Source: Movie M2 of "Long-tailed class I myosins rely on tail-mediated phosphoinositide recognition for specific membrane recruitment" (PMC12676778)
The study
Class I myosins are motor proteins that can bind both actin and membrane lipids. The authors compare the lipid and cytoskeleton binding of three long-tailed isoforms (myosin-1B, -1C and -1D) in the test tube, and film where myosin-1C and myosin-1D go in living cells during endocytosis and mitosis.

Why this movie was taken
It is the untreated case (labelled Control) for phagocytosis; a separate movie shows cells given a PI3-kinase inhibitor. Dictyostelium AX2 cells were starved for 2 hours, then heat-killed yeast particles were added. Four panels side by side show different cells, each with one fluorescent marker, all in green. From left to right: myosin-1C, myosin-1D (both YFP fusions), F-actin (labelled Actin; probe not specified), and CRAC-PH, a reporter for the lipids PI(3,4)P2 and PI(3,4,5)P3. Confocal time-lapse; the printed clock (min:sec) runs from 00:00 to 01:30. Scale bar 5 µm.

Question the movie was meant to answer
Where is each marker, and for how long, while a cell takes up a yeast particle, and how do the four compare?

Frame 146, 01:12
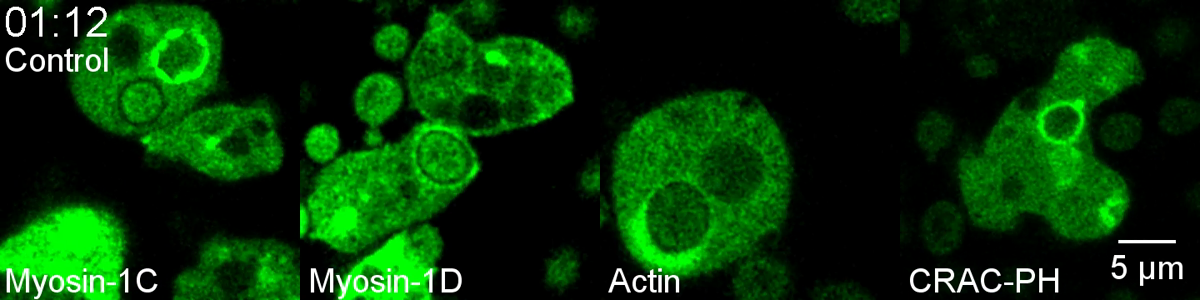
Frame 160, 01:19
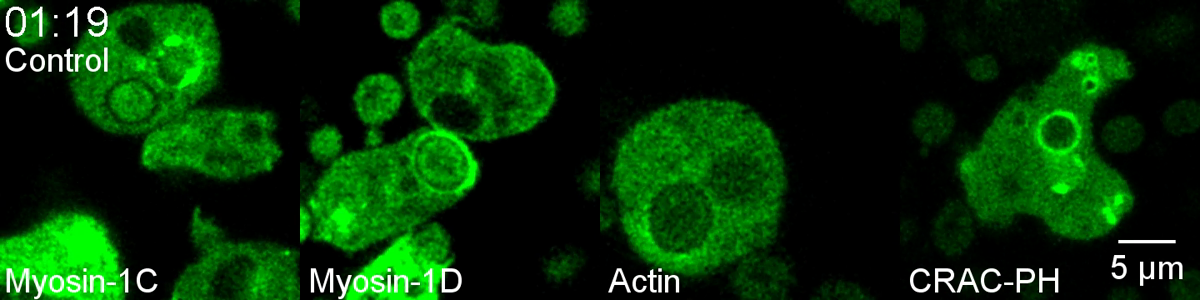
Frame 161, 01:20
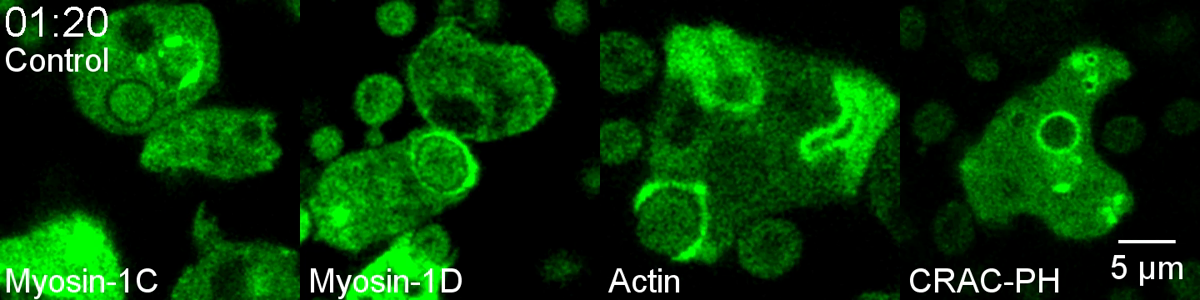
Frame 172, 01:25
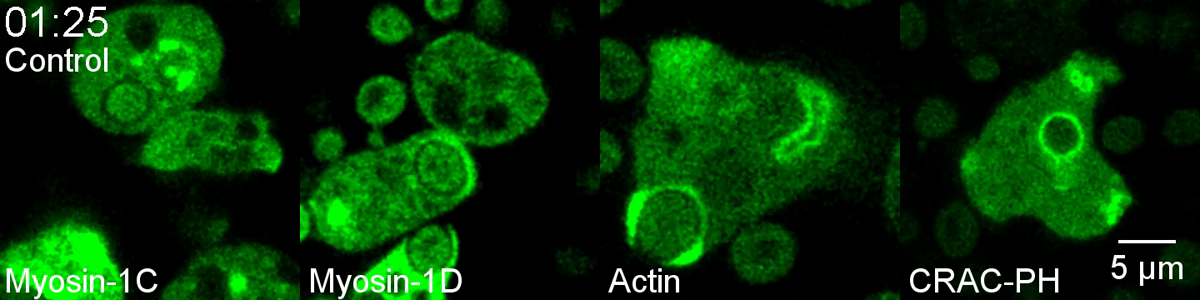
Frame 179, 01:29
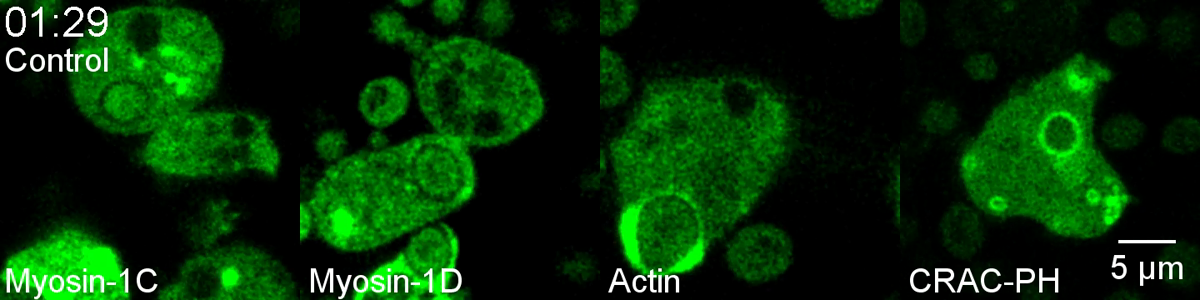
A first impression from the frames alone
The myosin-1C coat turns angular, then breaks into thick clumps. In the frames, the smooth ring becomes patchy and polygonal at 01:12-01:14 while the yeast is still nearly full-sized in section, then separates into pieces and later into a few thick clumps. A freely dissociating coat should dim evenly. Inference: the motor may sit in cooperative patches, perhaps actin-rich, that pull on the membrane or mark sites of membrane retrieval. The late clumps could also be a face-on view of a coat as the plane grazes the vacuole.

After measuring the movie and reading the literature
Motor coat on swallowed yeast breaks into patches
In the single swallowed yeast that could be followed (1 of 1), a bright shell of the motor myosin-1C thinned unevenly and split into separate patches, although the deepest holes and the late thick clumps appear as the image plane starts to slide towards the edge of the compartment.

This rests on one phagosome in one cell (1 of 1). The tests that would settle it, a z-stack, unclipped intensities and actin in the same cell, cannot be run on this file.

After an amoeba swallows a yeast, the motors that shaped the cup are expected to leave the new phagosome. In the myosin-1C panel the coat was partial around closure, then a bright, nearly complete ring built up by about 01:10. The question is whether that ring then breaks into pieces.

It does split. Through frame 145 the coat was a single bright piece; by frame 151 there were six, and the radius had fallen only from 25.4 px (frame 139) to 24.5. A second phagosome in the same cell kept its size, so the whole field was not drifting. Loss was uneven: from frame 139 to 157 the saturated area fell from 276 to 11 px at lower left but only from 149 to 108 px at lower right. A CRAC-PH ring in another cell stayed continuous from frame 106 to 178, though not at frame 100.

Several measurements narrow this. Before frame 157 the gaps were partial; only 8% of the ring was below a third of the median at frame 157, and gaps reached cytoplasm level at frame 160, when the interior was already filling with signal, the sign of a grazing section. The late thick clumps are therefore confounded, as the first reader warned. All sectors had dimmed somewhat by frame 151, one gap refilled, and the ring had been uneven during uptake too. The angular look is visible, but shape residuals were as large earlier.

Even dimming is made less likely, not excluded. At its peak 85-90% of the ring is clipped, so hidden differences could make sectors vanish at different times. Against that, the gaps did not match the places that were dim while the coat built up.

The best account is uneven coat removal. A link to actin is inference from the tight tail-actin binding of myosin-1C. Cooperative patches, pulling and membrane retrieval are untested. Nearby puncta could be vesicles, which gather round these phagosomes.

The source paper prints the clumped stage in Fig. 5b without comment, while its text says myosin-1C disappears shortly after closure. The images of Fig. S4 could not be seen. The nearest known result is gaps in a shedding actin coat on mammalian macropinosomes. What remains new is one example with a class I myosin; no repeat was available in the three other movies opened.

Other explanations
(These can act together, so the figures do not sum to 100%.) (1) Grazing section: about 75% to contribute to clumps after f160; about 25% as the main cause of the break-up. For: the interior brightens and the outline shrinks as the deepest gaps appear; a clump within the old outline at f166. Against: at f148-154 the interior is near its earlier level and the radius within 7%; the neighbouring phagosome is unchanged. (2) Even dimming of an already patchy coat, hidden by clipping: about 20%. For: 85-90% clipped at peak; all sectors lost ceiling area by f151; uneven earlier; the zone at 282-310 deg was already weak. Against: lower-left fell from ceiling towards cytoplasm while lower-right stayed at ceiling, and no correlation with build-up dimness; not decisive, as true peak heights are lost. (3) Small myosin-positive vesicles docking or budding: about 15% for the whole event, more for some dots. For: separate puncta beside the phagosome at f154-172; vesicles cluster round Dictyostelium phagosomes from about 30 s. Against: the main clumps lie in the ring line and descend from the continuous coat. (4) Compression or splice artefact: under 3%; change is gradual over more than 10 frames.

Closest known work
NEAREST: PMC8590015 (Phafin2, opened): mammalian macropinosomes shed a dense actin/filamin coat through gaps and are squeezed through them. Same: a coat opens by gaps on a new endocytic vacuole. Differs: mammalian, fluid-filled, actin/filamin rather than class I myosin. Left as new: a class I myosin coat, on a Dictyostelium yeast phagosome, seen once. PMC3022777 (opened): Dictyostelium eating yeast; MyoB in a layer at the phagosome membrane, MyoB/MyoC/MyoK at cup constrictions, coronin dispersed on cup closure; the passages read do not describe patchy loss from a closed phagosome. PMC13143211 (opened): Rab7 and PI(3,5)P2 vesicles cluster on Dictyostelium yeast phagosomes, with unevenness along the membrane measured; different markers and mechanism. PMC10309190 (opened): PI(3,5)P2 reporter on yeast phagosomes from 2 min; no myosin coat in passages read. PMC13142426 (abstract opening only): Myo1e/f in macrophage cup closure. The Dictyostelium WASH recycling study (cited in a check as Buckley 2016) was not found by my search and was not read.

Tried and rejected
A first circle tracker latched onto the inner edge and gave false radii; replaced by a fit to bright pixels. A first CRAC-PH comparator was centred on the wrong place; redone. Proving true angularity from shape residuals failed: similar values occur earlier. Ruling out even dimming from patch area failed: the top clump's ceiling area shrank from 124 px (f139) to 57 (f151), then grew again during grazing. Claiming fixed gaps failed for the one at 224-236 deg, which refilled by f160-163. M1, M3 and M4 were searched for a second event: M1 ends at 29 s with a macropinosome ring still present, M3 lasts 9 s, M4 is under inhibitor for 22 s with no bright coat.

